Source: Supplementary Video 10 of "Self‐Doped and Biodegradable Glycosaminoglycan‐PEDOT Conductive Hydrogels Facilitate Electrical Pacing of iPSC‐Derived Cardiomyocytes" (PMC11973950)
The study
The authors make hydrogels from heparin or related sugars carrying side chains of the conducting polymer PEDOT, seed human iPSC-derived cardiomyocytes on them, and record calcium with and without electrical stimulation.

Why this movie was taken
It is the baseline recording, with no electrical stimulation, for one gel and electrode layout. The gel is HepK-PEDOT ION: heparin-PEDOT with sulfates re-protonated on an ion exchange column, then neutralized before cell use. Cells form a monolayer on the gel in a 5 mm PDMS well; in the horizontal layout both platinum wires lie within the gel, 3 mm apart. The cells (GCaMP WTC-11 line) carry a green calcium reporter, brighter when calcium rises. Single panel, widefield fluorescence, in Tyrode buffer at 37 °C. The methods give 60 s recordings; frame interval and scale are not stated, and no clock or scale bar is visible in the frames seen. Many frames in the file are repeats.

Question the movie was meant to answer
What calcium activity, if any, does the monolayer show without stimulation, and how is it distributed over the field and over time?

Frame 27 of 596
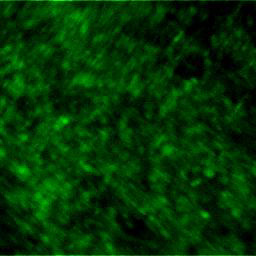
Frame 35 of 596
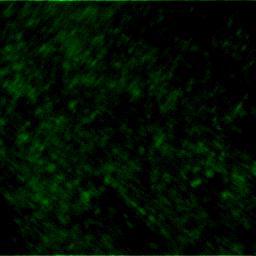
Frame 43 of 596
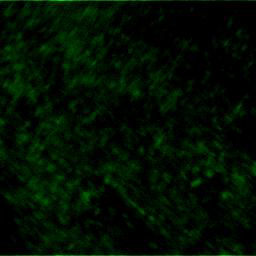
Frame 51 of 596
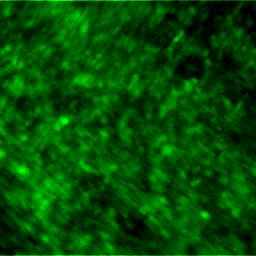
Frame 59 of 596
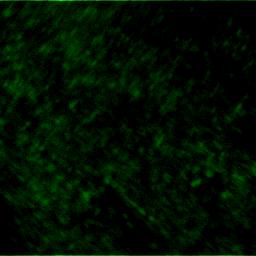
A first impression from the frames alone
One left-edge cell joins the shared beat but shows three rare, long calcium elevations about 220 frames apart. Frames: the same round cell stays raised in diastole at 34-35, still faintly at 43, and again at 252, and it also brightens with the shared beat. The top of the kymograph shows faint between-beat glow at about frames 26-41, 253-263 and 473-483. Earlier notes treated these as separate incidents. They appear to come from one location, with spacing near 220-225 frames, or about 22 s if a frame lasts 0.1 s. The first follows a beat and the last precedes one, so they are not simply slow relaxation. Inference: a slow calcium cycle, in the myocyte or in an overlying or underlying non-myocyte, is superimposed on the fast beat. Three events cannot establish a period.

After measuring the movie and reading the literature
A slow calcium pulse rides on the heartbeat
At one spot in a sheet of beating human stem-cell heart cells, a separate calcium pulse lasting a few seconds rose three times in a minute on top of the shared beat, and the same spot pulsed again in a second recording of the same field; whether one cell or two overlapping cells make the two signals is not settled.

Untested first: nothing here identifies the cell, and the one spatial test meant to separate one cell from two failed its control.

The sheet beats together about every 2.4 s, but one small spot near the left edge also carries a slower calcium signal. After correcting a 2.4-pixel drift and subtracting the light of eight surrounding patches, that spot is flat except for three pulses peaking at frames 31, 256 and 481, each 34-48 grey levels high against noise of 2.3 and lasting about 3-4 s. All 3 of 3 come from the same place. The same test found no pulse at 0 of 150 other sites. The first reader's observation is correct; the glows are the exposed parts of pulses that continue under the next beat.

Movie 9, paced at 1 Hz, sets the frame at about 0.1 s and shows the same field, shifted by 14 and 10 pixels. The same spot is raised at its start and peaks near frames 140 and 375. The activity therefore recurs in 2 of 2 recordings of this field, including during pacing, but it is one dish. The even 22.5 s spacing does not hold: gaps there are about 14-15 s and 23.5 s. A clock is not shown.

One cell or two? The pulses are centred about one pixel from the beat spot. When I planted artificial blobs in the beat image, the fit missed by that much in 46% of 350 cases, so the offset means nothing. What remains is that the pulse is not reset by a beat: its light declines through the beat much as it would between beats, though late in each tested beat it runs a little below the interpolated level. That mildly favours a separate slow cell overlapping the beating layer (55%) over one myocyte with an added slow release (38%).

The spot has company. Of 17 candidate spots, 7 including this one pass a strict test, and 2 continuous oscillators are obvious by eye; 4 have long pulses. In other fields the evidence is thin: 1 of 5 inspected spots in Movie 12, none of 4 in Movie 2 and none of 2 in Movie 4.

Slow spontaneous pulses are known in myofibroblasts and cardiac stromal cells, with longer intervals. A stromal cell surviving selection is the ordinary reading, unproven. The paper plots only whole-sheet rate and transient shape and does not mention these spots. Cell-type staining, optical sectioning and longer recordings would decide it.

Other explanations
1. One coupled myocyte with an added slow calcium release: about 38%. For: a bright beat spot sits at the same place, and the centre offset is within method error. Against: the pulse is not visibly reset by beats.
2. Slow relaxation after a beat: under 3%. Event 2 rises again after relaxation has begun; event 3 rises before a beat.
3. Drift, focus, bleaching or compression artefact: under 2%. Local, drift-corrected, 0 of 150 control sites, repeated in another file.
4. Contraction moving a bright object: under 2%. Tissue shift is about 0.2 px and pulses are seen in still diastole.
5. A 22.5 s clock: not supported. It rests on two gaps; in Movie 9 one gap is 235 frames but the one before is only about 140-155.

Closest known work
PMC3653915 (opened, passages), nearest: cultured subcutaneous myofibroblasts with spontaneous regular calcium oscillations, modal period 65-84 s by stiffness. Same: spontaneous slow single-cell pulses. Differs: longer period, no beating sheet, cell type known.
PMC9652790 (opened, passages): human cardiac stromal cells oscillate spontaneously through store-operated entry and IP3 receptors, about 0.0036 Hz in patient cells. Differs: far rarer, isolated culture.
PMC7771078 (opened, passages): calcium in rat myocytes and fibroblasts after laser injury. Differs: provoked.
PMC4632504 (not opened): myocyte-fibroblast co-culture.
What is left: such pulses recorded superimposed on the beat of a human iPSC-cardiomyocyte sheet on a conductive gel. Nine keyword searches cannot show that this is unreported.

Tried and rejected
Centre offset as proof of two cells: rejected by the injected-blob control. Phase-averaged template: left spikes at upstrokes because onsets jitter by a frame; replaced by patch regression. Fixed 22.5 s period: not upheld in Movie 9. Shared timing with the slow neighbour at (148,40): peaks 11, 246, 535 against 31, 256, 481; only one pair is close, so not claimed. Raw blob counts in other movies: Movie 2's 75 were not supported where inspected, 0 of 4. My earlier 'about ten other spots' is narrowed to 8 others (6 by strict test plus 2 continuous oscillators).

